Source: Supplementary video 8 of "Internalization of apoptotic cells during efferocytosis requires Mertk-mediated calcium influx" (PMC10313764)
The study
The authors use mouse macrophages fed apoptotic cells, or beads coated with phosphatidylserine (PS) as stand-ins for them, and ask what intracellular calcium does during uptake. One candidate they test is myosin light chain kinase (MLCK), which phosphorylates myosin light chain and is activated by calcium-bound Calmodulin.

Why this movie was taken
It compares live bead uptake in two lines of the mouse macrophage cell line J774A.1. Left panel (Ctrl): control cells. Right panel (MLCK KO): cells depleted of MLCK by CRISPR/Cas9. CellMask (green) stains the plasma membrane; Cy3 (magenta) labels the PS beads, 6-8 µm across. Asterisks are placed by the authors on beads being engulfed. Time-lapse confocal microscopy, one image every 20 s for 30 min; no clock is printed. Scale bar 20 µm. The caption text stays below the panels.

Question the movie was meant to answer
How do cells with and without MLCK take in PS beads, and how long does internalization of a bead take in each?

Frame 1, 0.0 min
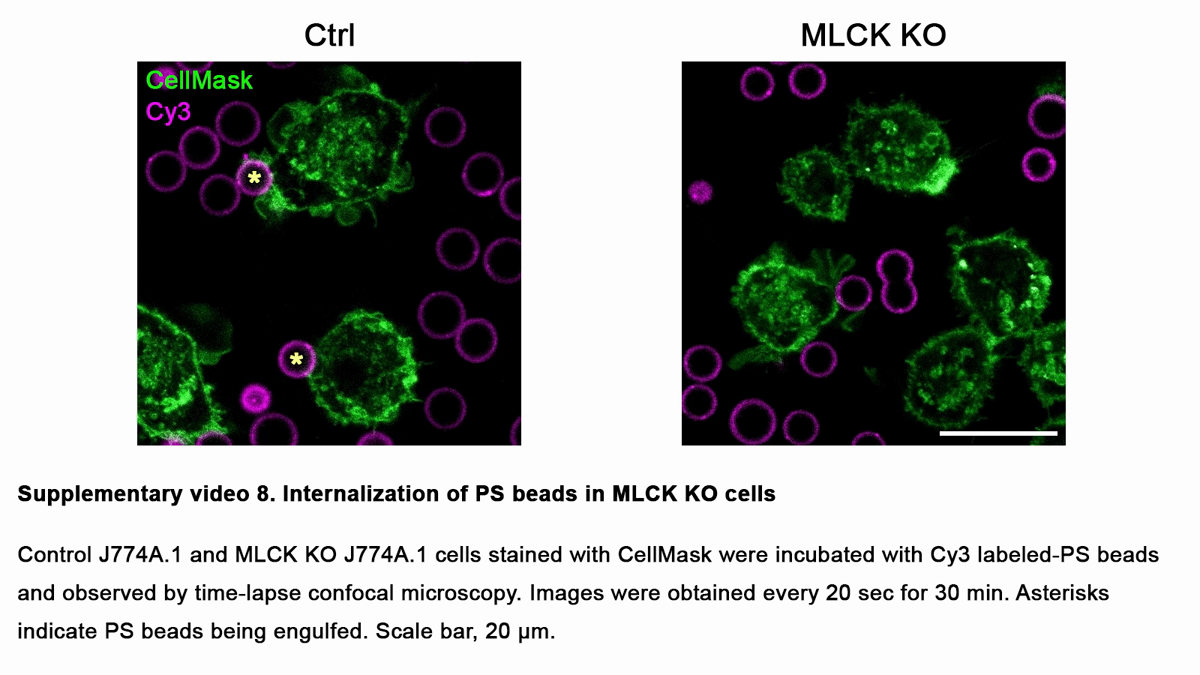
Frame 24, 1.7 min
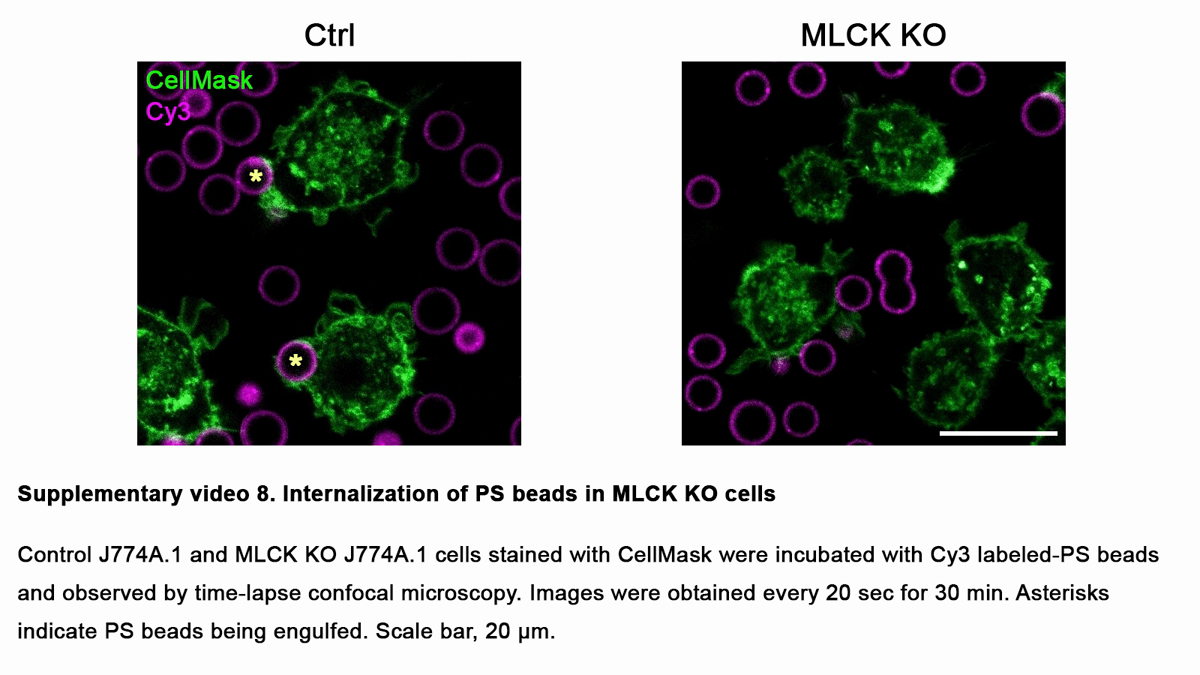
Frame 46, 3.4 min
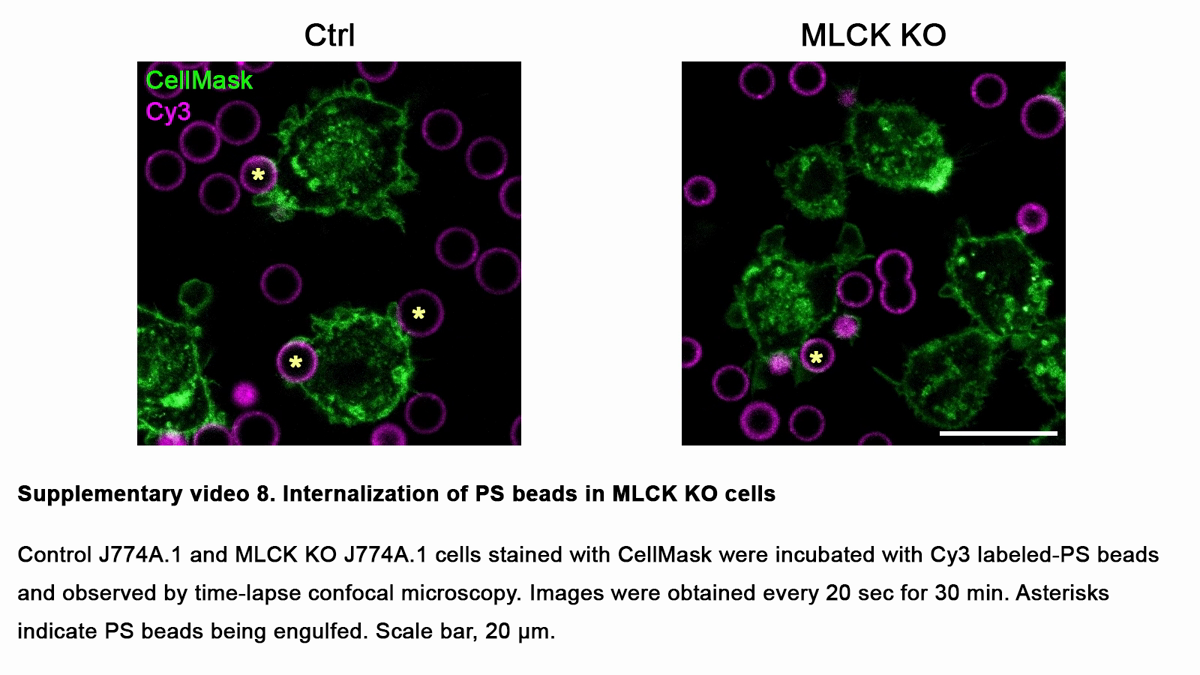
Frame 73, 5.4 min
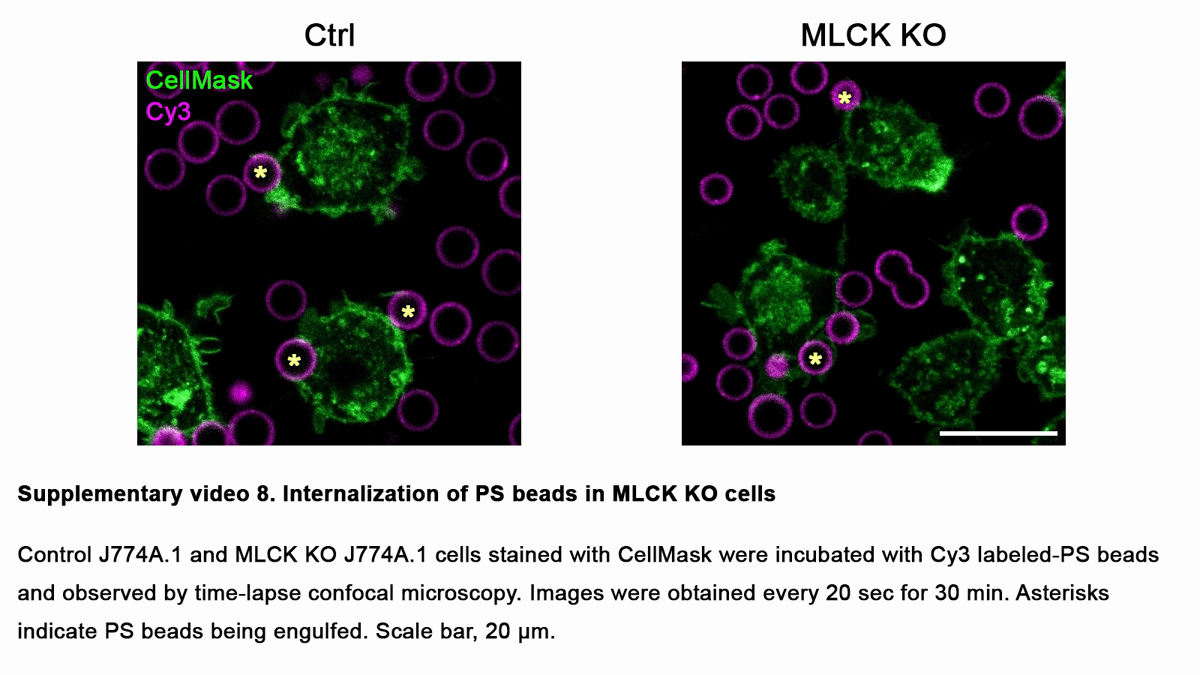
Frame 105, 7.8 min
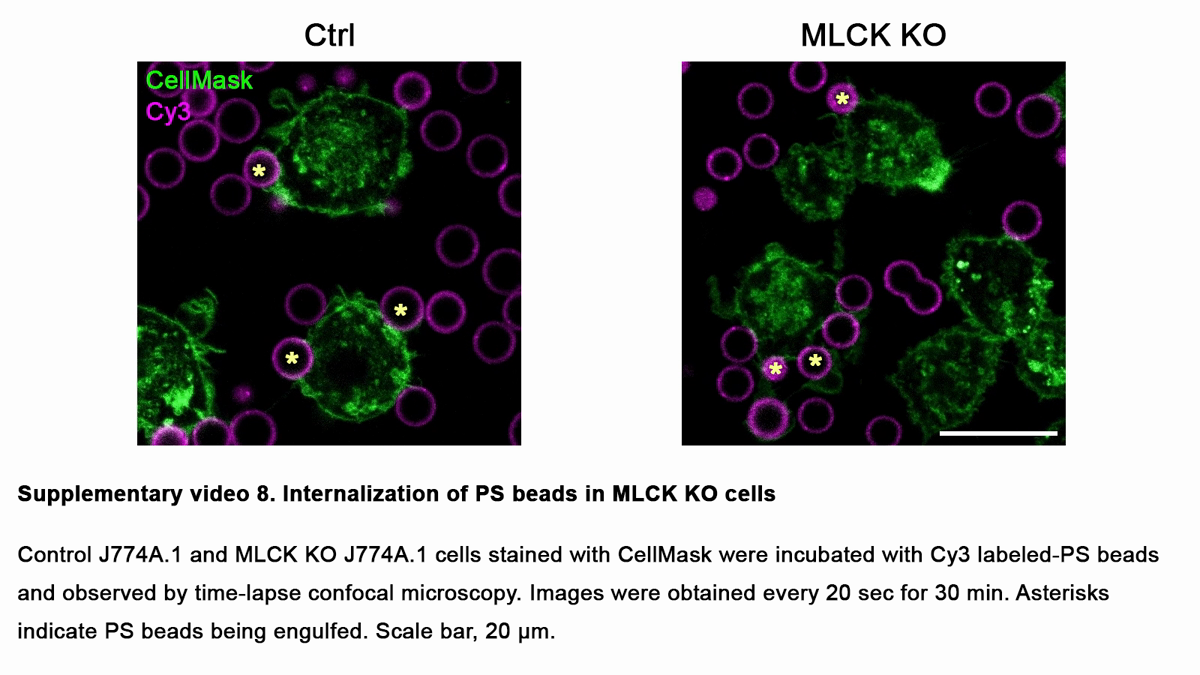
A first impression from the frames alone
The unfinished beads are mechanically linked to other beads, a possible confound for the delay. Seen: the knockout bead still marked at the end belongs to a touching pair present from the first frame, and the pair pivots together. The control bead still marked at the end touches other beads that line up toward a neighbouring cell. Established: phagocytosis depends on target size and shape. Inference: a doublet or chain is a longer, heavier or tethered target, and a chain reaching a second cell could be pulled from both ends. Some of the long durations may reflect target geometry rather than MLCK.

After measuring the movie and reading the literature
One stalled target is two fused beads
One of four targets marked in cells lacking MLCK is really a two-lobed fused particle, yet a clearly isolated single bead in the same panel was also not taken in, so bead linkage is not needed for slow uptake, although how much it adds cannot be tested here.

Three decisive tests cannot be run here: no control cell meets a fused pair in the four movies scanned, isolated beads are too few to re-time, and contacts outside the focal plane are invisible.

What is seen: one of the four targets marked in the knockout panel is not a single bead. Its lobes stay 27.4 ± 0.18 px apart in 77 images while the axis swings 31 degrees, and the Cy3 coat is missing where they meet: junction-to-rim ratio 0.21, against 0.76-1.27 for other close pairs in the movie. Overlap or steady spacing alone would not prove this, because separate pairs can show either. The first reader understated it: this is a fused dumbbell. Fusion at manufacture is inferred.

The other linkages are weaker. The last marked control bead sits near a row of beads, but distance and angle to its neighbour change and their steps correlate at only 0.41. It was first marked at 15 min, so recording ended early for it. Beads in the knockout cluster mostly move together, but with gaps and membrane between them.

Is linkage needed for slow uptake in knockout cells? One clear counterexample says no. A sphere with no detected neighbour within 0.65 µm in 65 of 65 images was marked for 21.7 min, stayed between a third and two thirds covered in 2-min samples, and still looked external at 30 min. Two further knockout spheres lasted 18.0 and 18.7 min, but lie in the cluster and count only weakly.

Other measurements point the opposite way. Among seven marked control beads, the three with any detected contact have marks of 14.0, at least 15 and at least 15.3 min; the four without have 7.0, 10.3, 11.0 and at least 14.3. By rank, ignoring censoring, p is about 0.06 one-sided. Contact may therefore slow uptake, although one contacted bead is also the largest, and two were largely covered by 10 min, long before their marks ended.

Fig. 4G shows the dumbbell as an example target without comment. Whether Fig. 4H includes it is unknown; if it were the 19-min point, dropping it would lower the mean of 22 by about 0.4 min against a gap of about 4 (inference).

Harder wrapping of two-lobed targets is already known from dumbbell colloids and budded yeast. Shape and genotype cannot be separated for this single particle. The practical lesson is modest: flag fused and unfinished targets when timing uptake.

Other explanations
1. The dumbbell is slow because of its shape, in any genotype: not excluded. For: crossing the waist is slowest in PMC10214445 and cups stall at necks in PMC3022777. Against a pure neck stall: membrane lies along the cell-facing side of both lobes (0.52 and 0.50 of exposed outline at 29.7 min). About 40% that shape adds to its delay.
2. Bead contact slows uptake in general. For: the control ordering above, p about 0.06. Against: 2 of 3 contacted control beads still finished; the isolated KO sphere did not. About 35%.
3. Two loosely touching spheres: against, no wall and fixed spacing. About 4%.
4. Two spheres at different heights: could shorten the distance, but should keep both walls. About 3%.
5. Tug-of-war by a second control cell along the row: neighbour coupling weak (0.41; 0.25 over 5 steps); not directly tested. About 10%.
6. The control bead is unfinished because it was first marked at 15 min: censoring is seen; that it would soon have closed is untested. About 65%.

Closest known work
Nearest: PMC10214445 (passages read). Rigid dumbbell colloids wrapped by vesicles; crossing the waist is slowest and binding of the second lobe decides full wrapping. Same: fused two-lobed particle, second lobe binds. Differs: passive vesicles, no cell.
PMC3022777 (passages read): Dictyostelium cups stall, release or bite at the neck of hourglass yeast, for minutes; myosin II absent while uptake proceeds. Differs: amoeba, deformable yeast, no MLCK.
PMC11596049 (passages read): macrophages engulf coupled 2 µm IgG-coated and 4.5 µm uncoated beads. Differs: IgG, unequal beads, no genotype.
PMC8585483 (abstract only): myosin forces in macrophage phagocytosis of single targets.
Left as new: only that a fused bead is among the example targets of this one movie and figure, and one description of a KO macrophage holding a dumbbell broadside.

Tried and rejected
Co-movement as proof of linkage: rejected, separate beads on one KO cell correlate at 0.79. Overlap and steady spacing alone: rejected as above. The a check pairs as touching controls for the wall test: replaced by a check pairs. Control uptake in videos 5 and 7 (one cell each, by eye) as evidence that linked beads enter together: rejected, the beads may have entered singly and touched afterwards. Pure neck stall: not supported.
Limits: coverage is noisy (KO bead K1 reads 0.83 at 4 min and 0.26 at 12; an unmarked bead reaches 0.49; the lobes range to 0.73 in single samples); the free-bead control Cfree3 read zero throughout. Out-of-plane disc-like beads are often missed. The first 13 images lack a track of the lower lobe, though a check shows no wall then. Tracks Cfree1 (really marked bead C3) and Cfree2 (6 images) were not used. KO rings are smaller (15.9 vs 18.6 px), cause unknown.

